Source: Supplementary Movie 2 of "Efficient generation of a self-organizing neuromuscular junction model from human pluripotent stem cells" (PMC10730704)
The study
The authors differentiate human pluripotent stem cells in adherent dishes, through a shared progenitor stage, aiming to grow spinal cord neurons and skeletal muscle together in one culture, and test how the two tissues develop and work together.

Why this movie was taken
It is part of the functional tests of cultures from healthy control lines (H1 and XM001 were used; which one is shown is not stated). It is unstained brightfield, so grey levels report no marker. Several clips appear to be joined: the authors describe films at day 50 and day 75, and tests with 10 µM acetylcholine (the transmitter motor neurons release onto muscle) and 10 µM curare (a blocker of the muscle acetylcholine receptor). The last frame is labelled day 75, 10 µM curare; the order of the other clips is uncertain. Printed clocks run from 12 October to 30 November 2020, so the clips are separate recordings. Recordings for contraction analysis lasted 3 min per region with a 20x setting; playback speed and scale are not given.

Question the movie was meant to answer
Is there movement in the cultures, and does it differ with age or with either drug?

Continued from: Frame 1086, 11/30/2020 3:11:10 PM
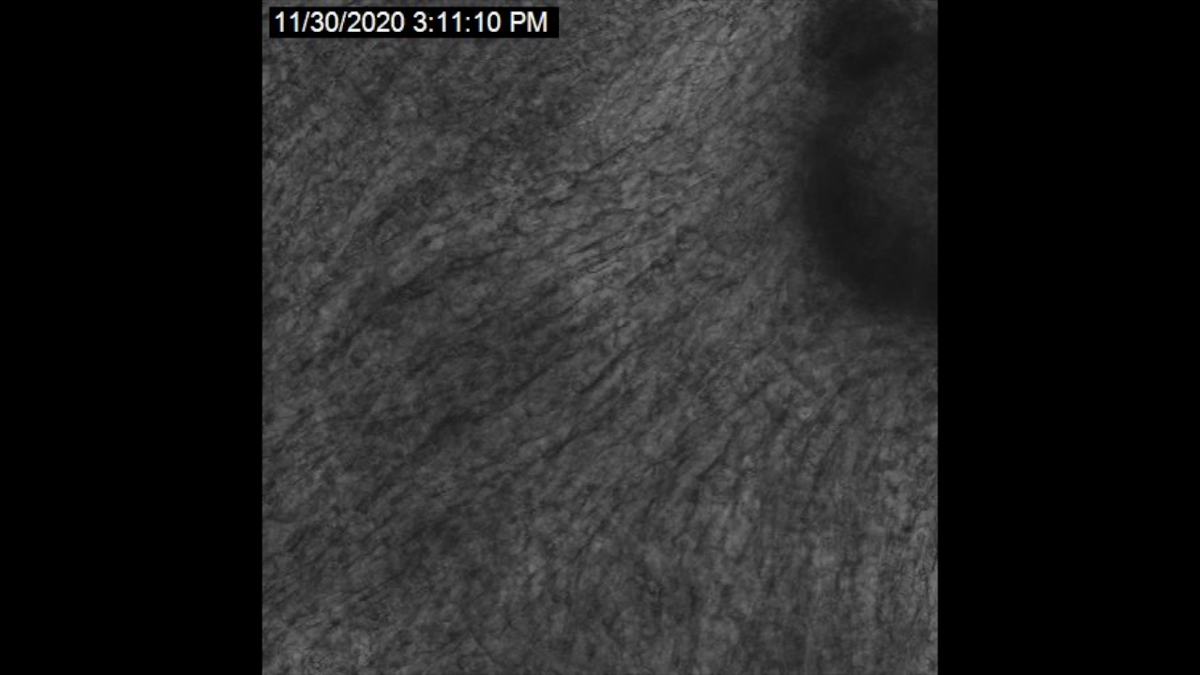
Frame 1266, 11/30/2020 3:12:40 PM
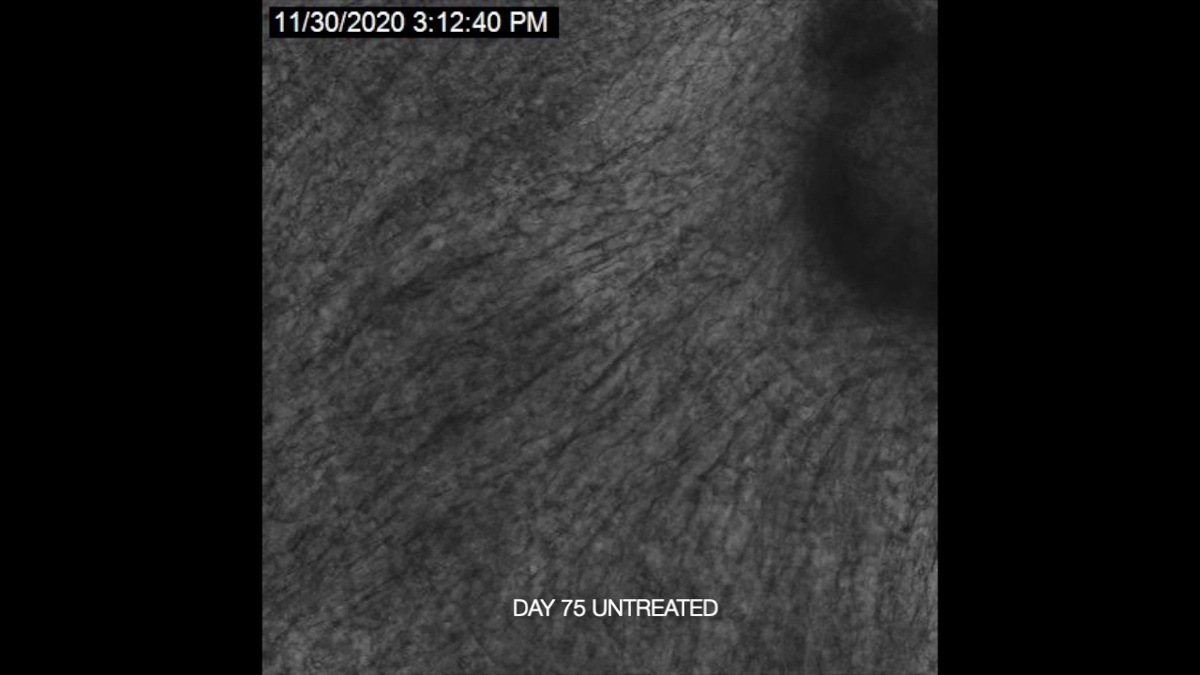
The day-75 tissue contracts spontaneously and often without drug. In these 90 seconds about nine separate movements pass through the layer, each reversing within a few seconds. The clearest, at 3:11:32, carries a broad band of aligned strands along their own axis, away from the dense mass, by roughly 0.5% of the field's width. The mass edge moves only about a quarter as far and the far corners of the layer hardly at all, so neither a shifted dish nor a focus change explains it. At other times a different patch moves, for example the strands below the mass at 3:11:18, so several groups of fibres are probably active independently.

The layer returns to about the same shape each time, so fibres relax fully between pulls, presumably as calcium returns to the sarcoplasmic reticulum. This untreated culture moves far more often than the day-50 one, while its largest shift is similar if the magnification is the same. More contractile fibres, or more regular firing by motor neurons, would both do that. The label confirms day 75, so by the clock this cannot be the day-50 dish grown older, and the difference may reflect the differentiation batch or region as well as age.

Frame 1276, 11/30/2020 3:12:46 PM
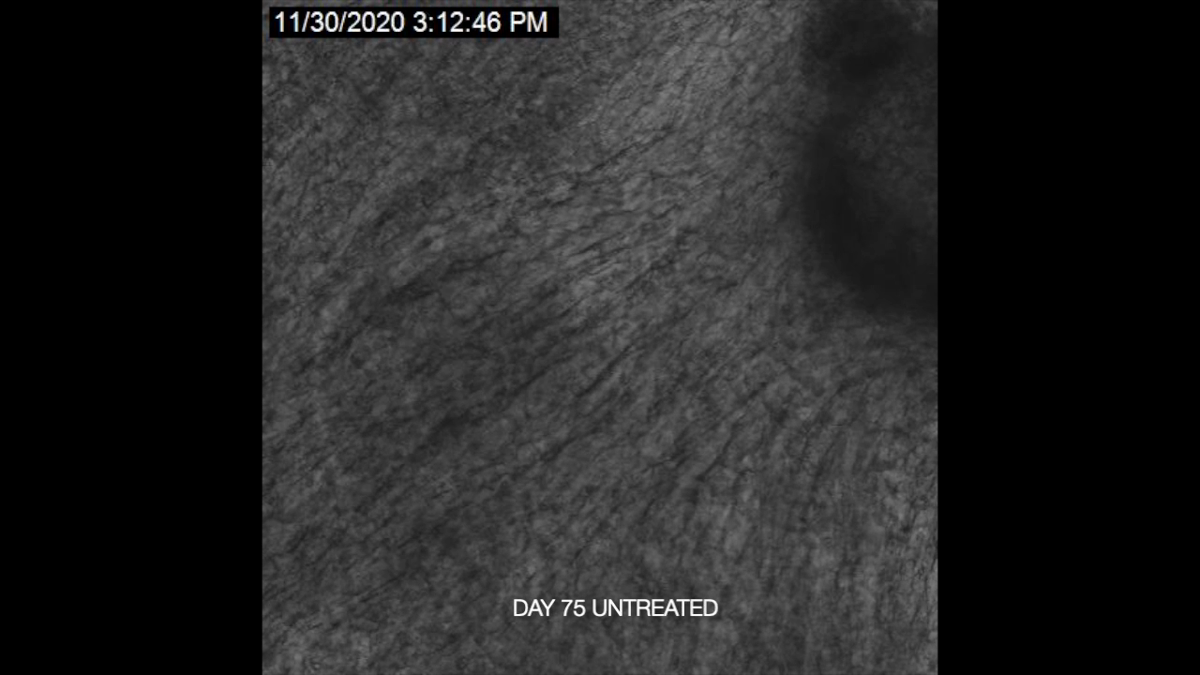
The untreated day-75 tissue contracts again, in one of its larger spontaneous pulls. The aligned strands rest for the first second or two, then a broad band of them slides along its own length, away from the dense mass, building over two to three seconds and still displaced at the end. The edge of the mass moves much less, and cells on the far side of the layer barely shift, so the pull arises within the layer.

Movement along the strand axis, away from the mass, is what shortening fibres farther out would produce by pulling on the cells in line with them. It has the same direction as the strongest movement before it, which suggests that one group of fibres is recruited repeatedly. A single skeletal twitch is largely over within a second, so a rise lasting two seconds or more suggests repeated firing that sums twitches, or the slow give of the surrounding tissue. No individual fibre can be followed, and without a blocker neural drive cannot be told from the myotubes' own excitability.

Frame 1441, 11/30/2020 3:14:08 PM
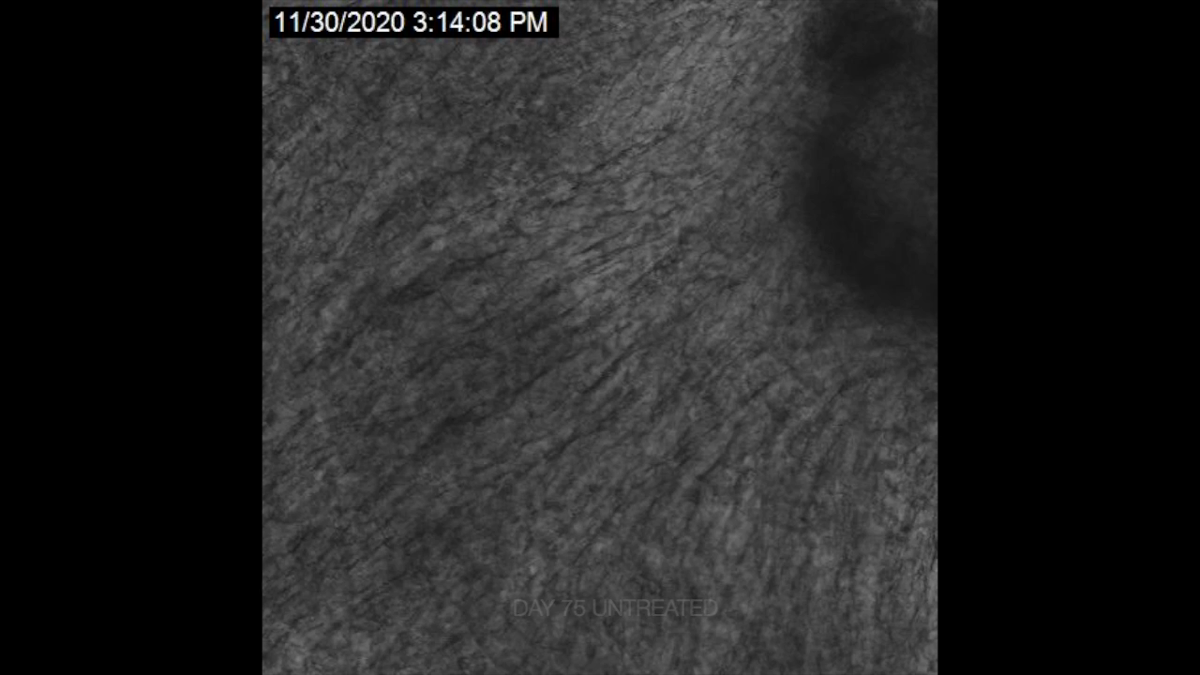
The day-75 tissue keeps contracting spontaneously until its untreated recording ends, without building up lasting shortening. The last pull has reversed by 3:12:48, and about nine more follow in these 80 seconds. Their direction and place vary. At 3:13:00 the strands again slide away from the mass; at 3:13:28 a wide part of the layer is drawn across the strands rather than along them; at 3:13:52 tissue in the part of the layer farthest from the mass moves most. Each time the rest of the field, including the edge of the mass, moves less.

Pulls from changing sites suggest several groups of fibres that fire separately, as separate motor units or independently excitable myotubes would. Their forces are not pooled, which may be why each shift stays small even though many strands share an axis. Repeated full relaxation argues against contracture. Motor neuron drive remains indistinguishable from the myotubes' own excitability here; curare on this same region would be the informative comparison.

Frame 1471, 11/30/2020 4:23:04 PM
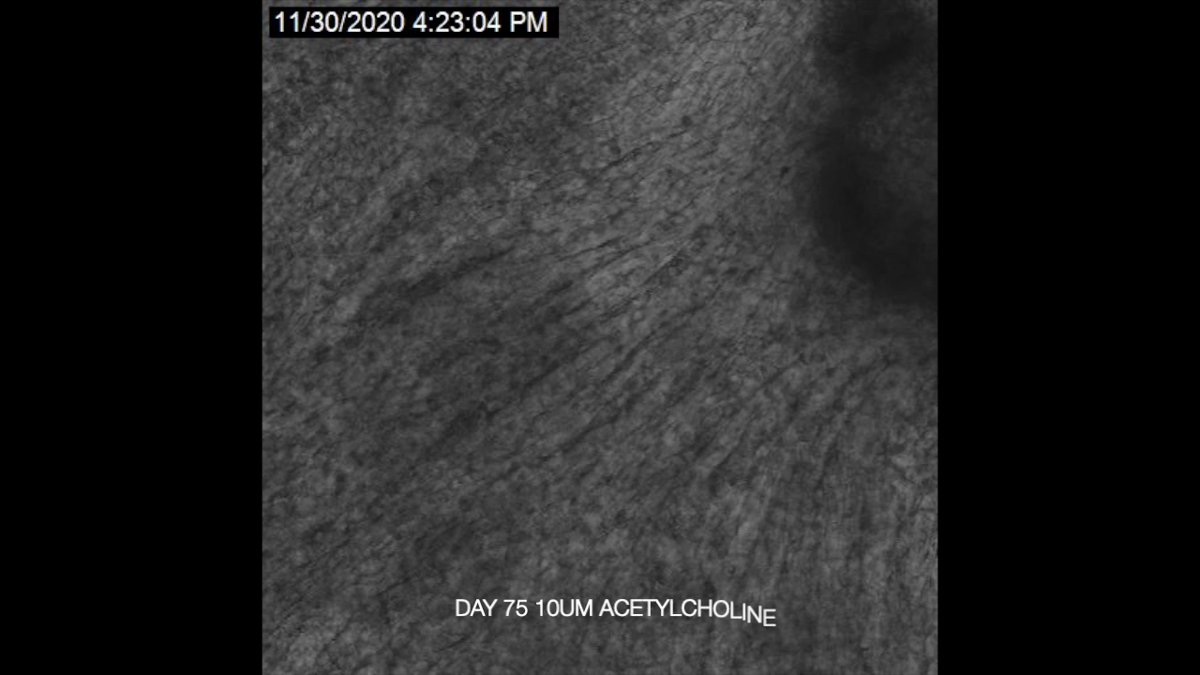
The day-75 culture, now in 10 µM acetylcholine, contracts strongly as a tissue. After about five still seconds, strands across the layer slide away from the dense mass along their own axis from 4:22:56, peak at 4:22:58 by about 2% of the field's width, and are mostly back by 4:23:04. That is about four times the largest untreated movement. The edge of the mass, almost still before, is dragged the same way by about a third as much.

Cells on the far side of the layer move toward the incoming strands, so the two sides converge. Neither a nudged dish nor a focus change produces that pattern; shortening of fibres in the far part of the layer does, while the tissue next to the mass is stretched. Many fibres must act together, unlike the scattered pulls seen untreated.

The displacement lasts about five seconds, too long for one twitch; repeated action potentials could keep calcium high enough to sum twitches. Relaxation while the transmitter is presumably still present suggests bursts rather than steady depolarization, though the strands settle slightly short of where they began, so some tone may remain. Acetylcholine could trigger this on fibres or by exciting neurons, which also carry its receptors. One event after a 69-minute gap cannot settle that.

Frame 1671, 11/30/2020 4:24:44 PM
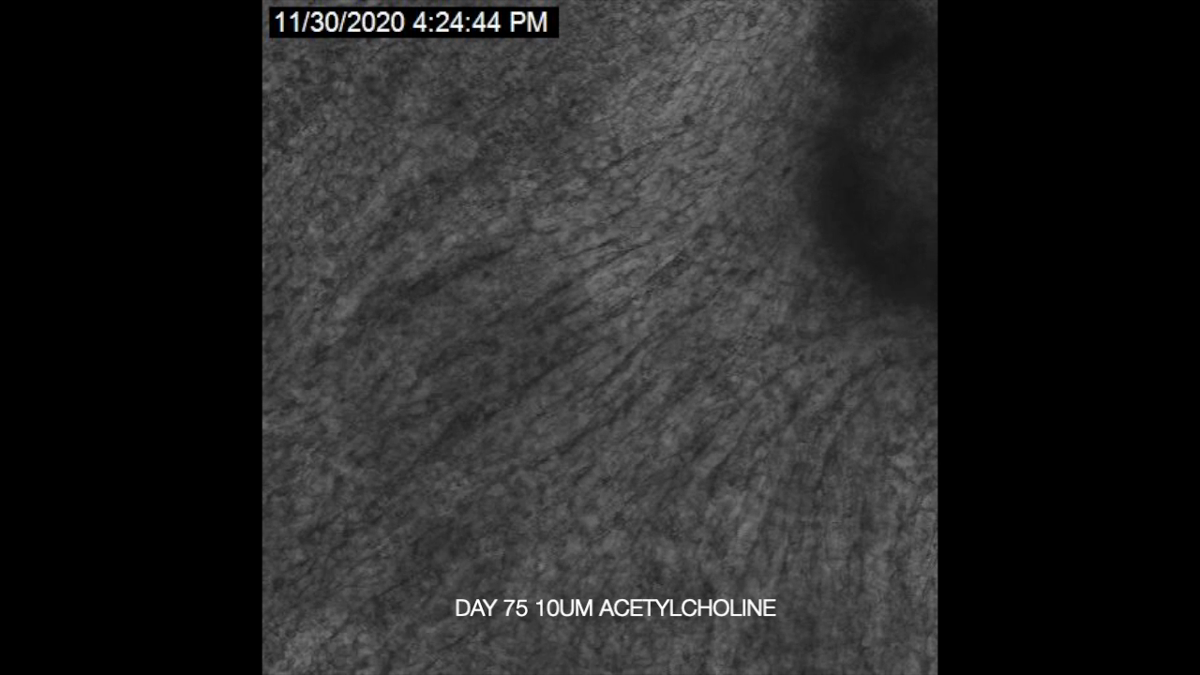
The day-75 tissue contracts in strong, separate bouts during these 100 seconds in acetylcholine. The aligned strands slide away from the dense mass at about 4:23:26, 4:23:40, 4:23:58, 4:24:02 and 4:24:07, so the last three form a cluster within ten seconds. The largest reach about 1.6% of the field's width, roughly three times the biggest untreated pull, and drag the edge of the mass with them. Each falls to a third or less of its peak by about two seconds later, or within four when another pull follows closely, and tissue in between is nearly at rest. At the very end the strands farthest from the mass begin to shift again.

The direction and the converging pattern repeat nearly exactly, so the same population of fibres is probably recruited each time. Untreated pulls came from varying sites, so in this recording activity looks more synchronized as well as larger. A shared drive, such as bursts in motor neurons excited by the transmitter, would do this; fibres brought close to threshold together by added acetylcholine would too.

The bouts are irregular, about 5 to 30 seconds apart, and are not more numerous than the small untreated movements, so force or recruitment changes more than rate. Full relaxation between bouts argues against contracture.

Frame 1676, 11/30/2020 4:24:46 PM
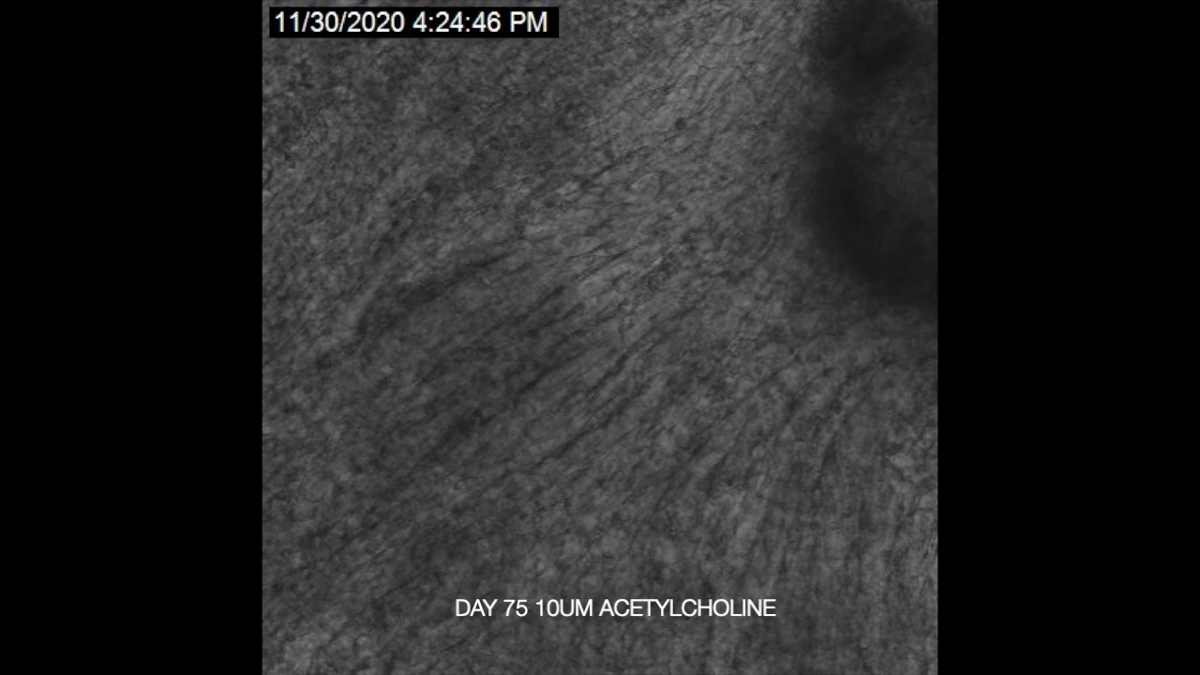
The day-75 tissue in acetylcholine contracts again here. Within two seconds, the aligned strands between the dense mass and the far side of the layer slide together along their own axis, away from the mass, by about 1.6% of the field's width. The strands farthest from the mass had already begun to move, so the pull starts there and spreads to the rest. Cells on the far side of the layer move to meet them, and the layer darkens and sharpens along a curved ridge where they converge, probably a shallow fold.

The edge of the mass is dragged along by only about a quarter to a third as much, and the strands beneath it by about a fifth. The tissue between mass and moving strands must therefore stretch while the far part is compressed, which places the shortening fibres in the far part of the layer and makes the mass a compliant attachment, not a fixed one. A nudged dish or a whole-field focus change could not stretch one part and compress another.

The spontaneous movements seen before the drug mean acetylcholine need not have triggered this particular contraction, whether through muscle receptors or neurons. Relaxation is not yet visible.

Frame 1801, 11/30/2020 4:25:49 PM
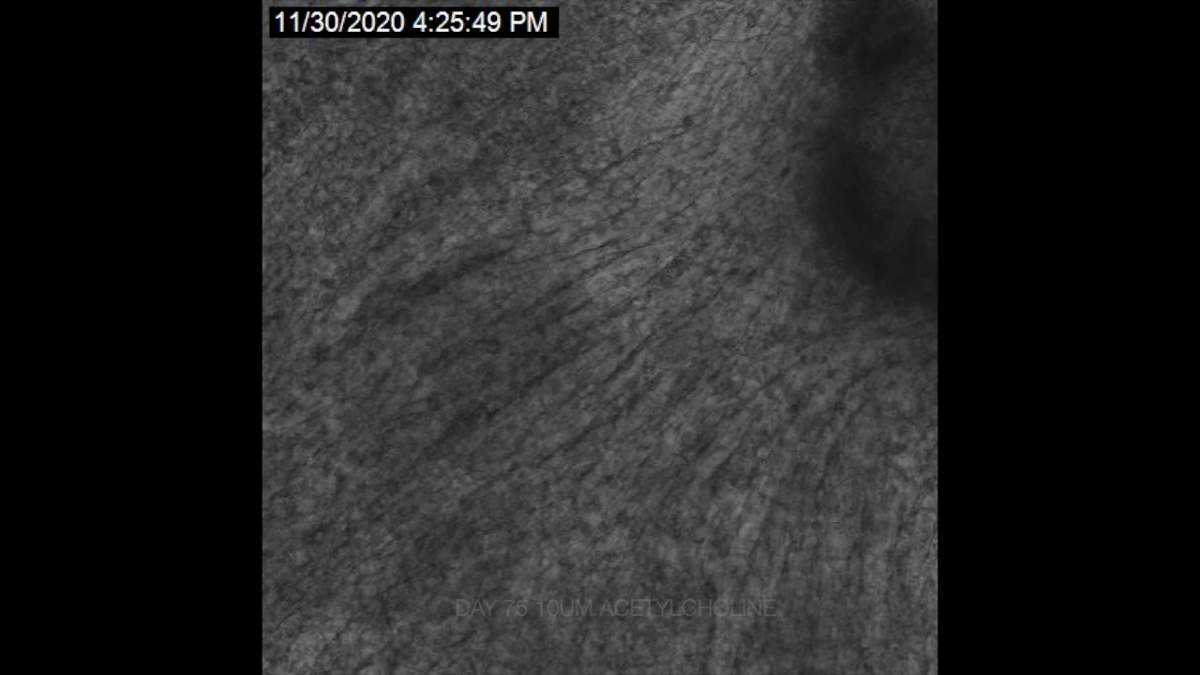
The day-75 tissue relaxes and then contracts again and again to the end of the acetylcholine recording. After the pull at 4:24:46 the strands recover most of the distance toward the dense mass within about two seconds and the remainder over the next six to eight, and the curved ridge softens. The fast part fits calcium being pumped back so that myosin releases actin; the slow tail is probably fibres still partly active or the passive recoil of stretched cells and matrix.

Further pulls follow, peaking at about 4:25:03, 4:25:13, 4:25:33, 4:25:41 and 4:25:47. They repeat the same direction and convergence, so the same fibres probably take part. The one at 4:25:03 builds and fades over about ten seconds, as a train of firing with changing recruitment would; the others are shorter. All are smaller than the strongest earlier contractions, at roughly a third to two thirds of their stroke. Partial receptor desensitization, transmitter breakdown or fatigue could each weaken them, and variable recruitment could too.

The strands are back near rest at the end, so activity remains intermittent with no contracture. Curare on this same region would test its dependence on nicotinic receptors.

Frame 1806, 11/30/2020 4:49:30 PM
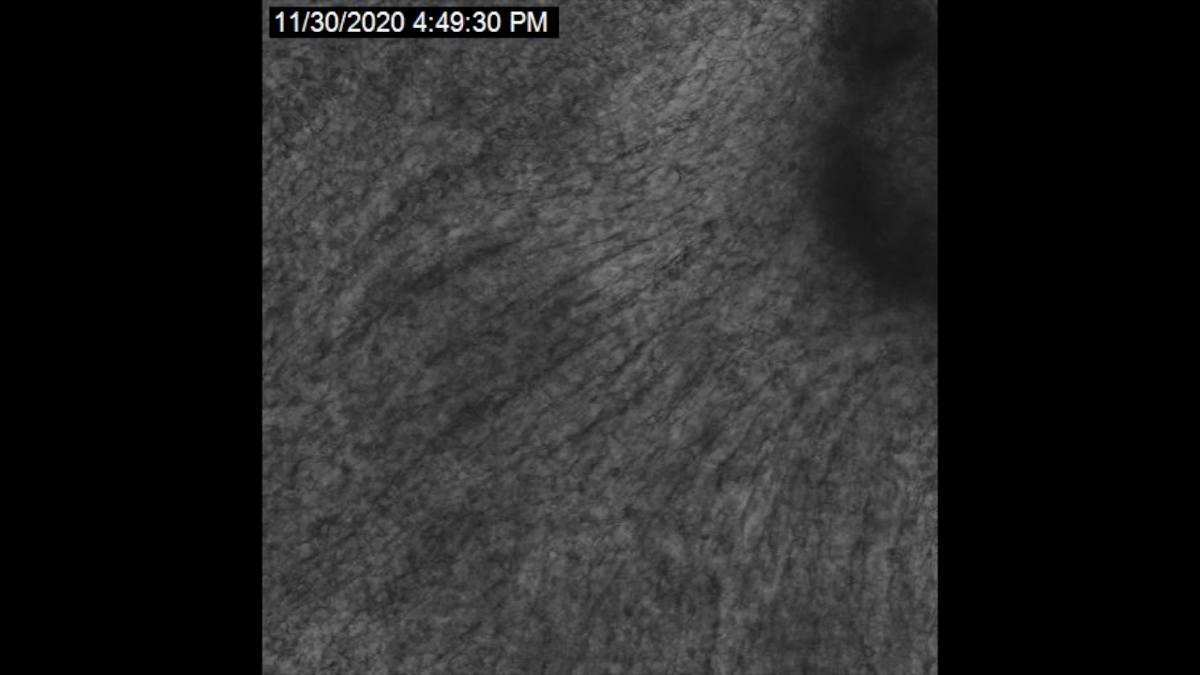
The day-75 tissue has come through a 24-minute pause in a relaxed shape, with no contraction left standing. The strands lie slightly nearer the dense mass than at the last acetylcholine moment, by more than the small shift of the whole dish. That is the direction of relaxation, so some residual tone has probably been lost, though a change of focus makes so small an offset uncertain. The layer is not torn from its attachments. Some fine strands have faded while others below the mass stand out more, most likely because focus sits at a slightly different depth.

No treatment is marked yet, but this is probably the start of the curare recording. It is more informative than the day-50 one, because this same region contracted strongly and repeatedly in acetylcholine, about a dozen times in three minutes, and often, if weakly, without it. If that activity depended on nicotinic receptors, whether at nerve-muscle synapses or on neurons, curare should reduce it; twitches the myotubes generate themselves should persist. Leftover acetylcholine could weaken the block, and one quiet moment says nothing about it.

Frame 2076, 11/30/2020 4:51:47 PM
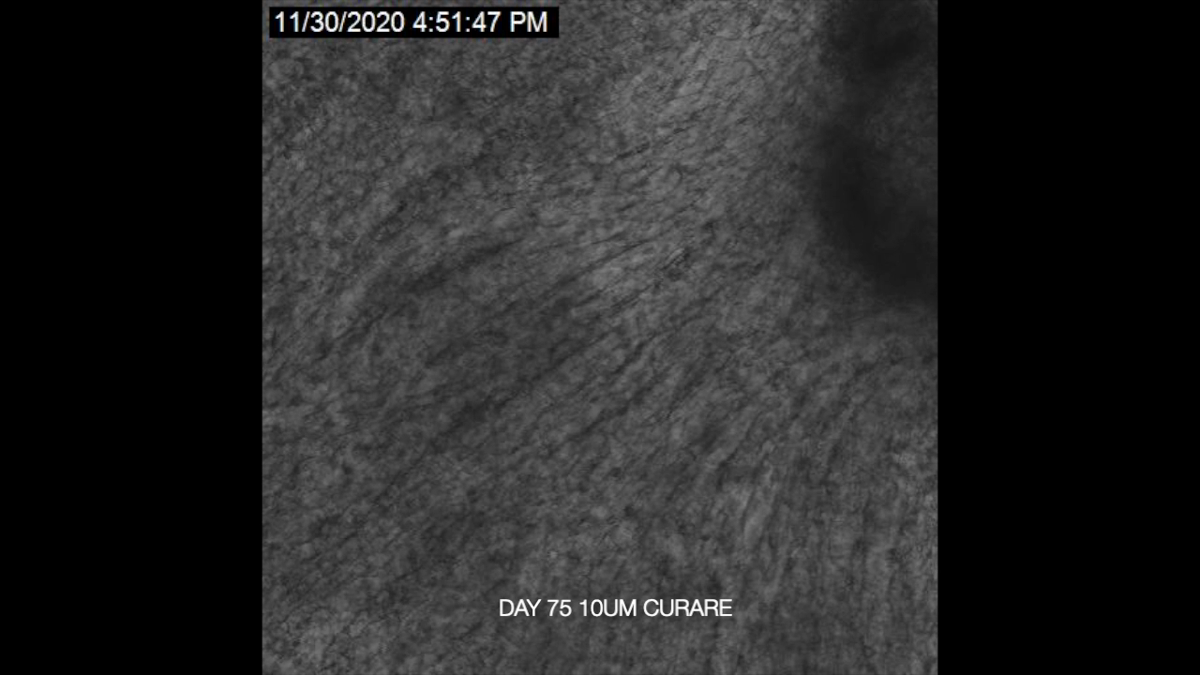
The day-75 tissue stops contracting for these 137 seconds, now confirmed as 10 µM curare. At two-second looks the strands, the elongated cells below the dense mass and the edge of the mass keep their positions, with only a slow drift far smaller than any earlier pull. Neither the strong coordinated slides seen in acetylcholine nor the small scattered movements seen untreated appear even once.

This is what block should look like if both kinds of movement needed nicotinic receptors: curare occupies them, fibres are not depolarized, and calcium stays in the sarcoplasmic reticulum. In the untreated recording, movements came every several seconds, so more than two minutes of stillness is unlikely to be a chance lull. Myotubes firing on their own should have gone on moving. In engineered human muscle with motor neurons, d-tubocurarine likewise abolished spontaneous twitches, at a tenfold higher dose (PMC8175425).

Curare also blocks nicotinic receptors on neurons, so part of the silence could arise upstream of the muscle. Fatigue or fading drive could also quiet the muscle, and recovery after washout would help separate these.

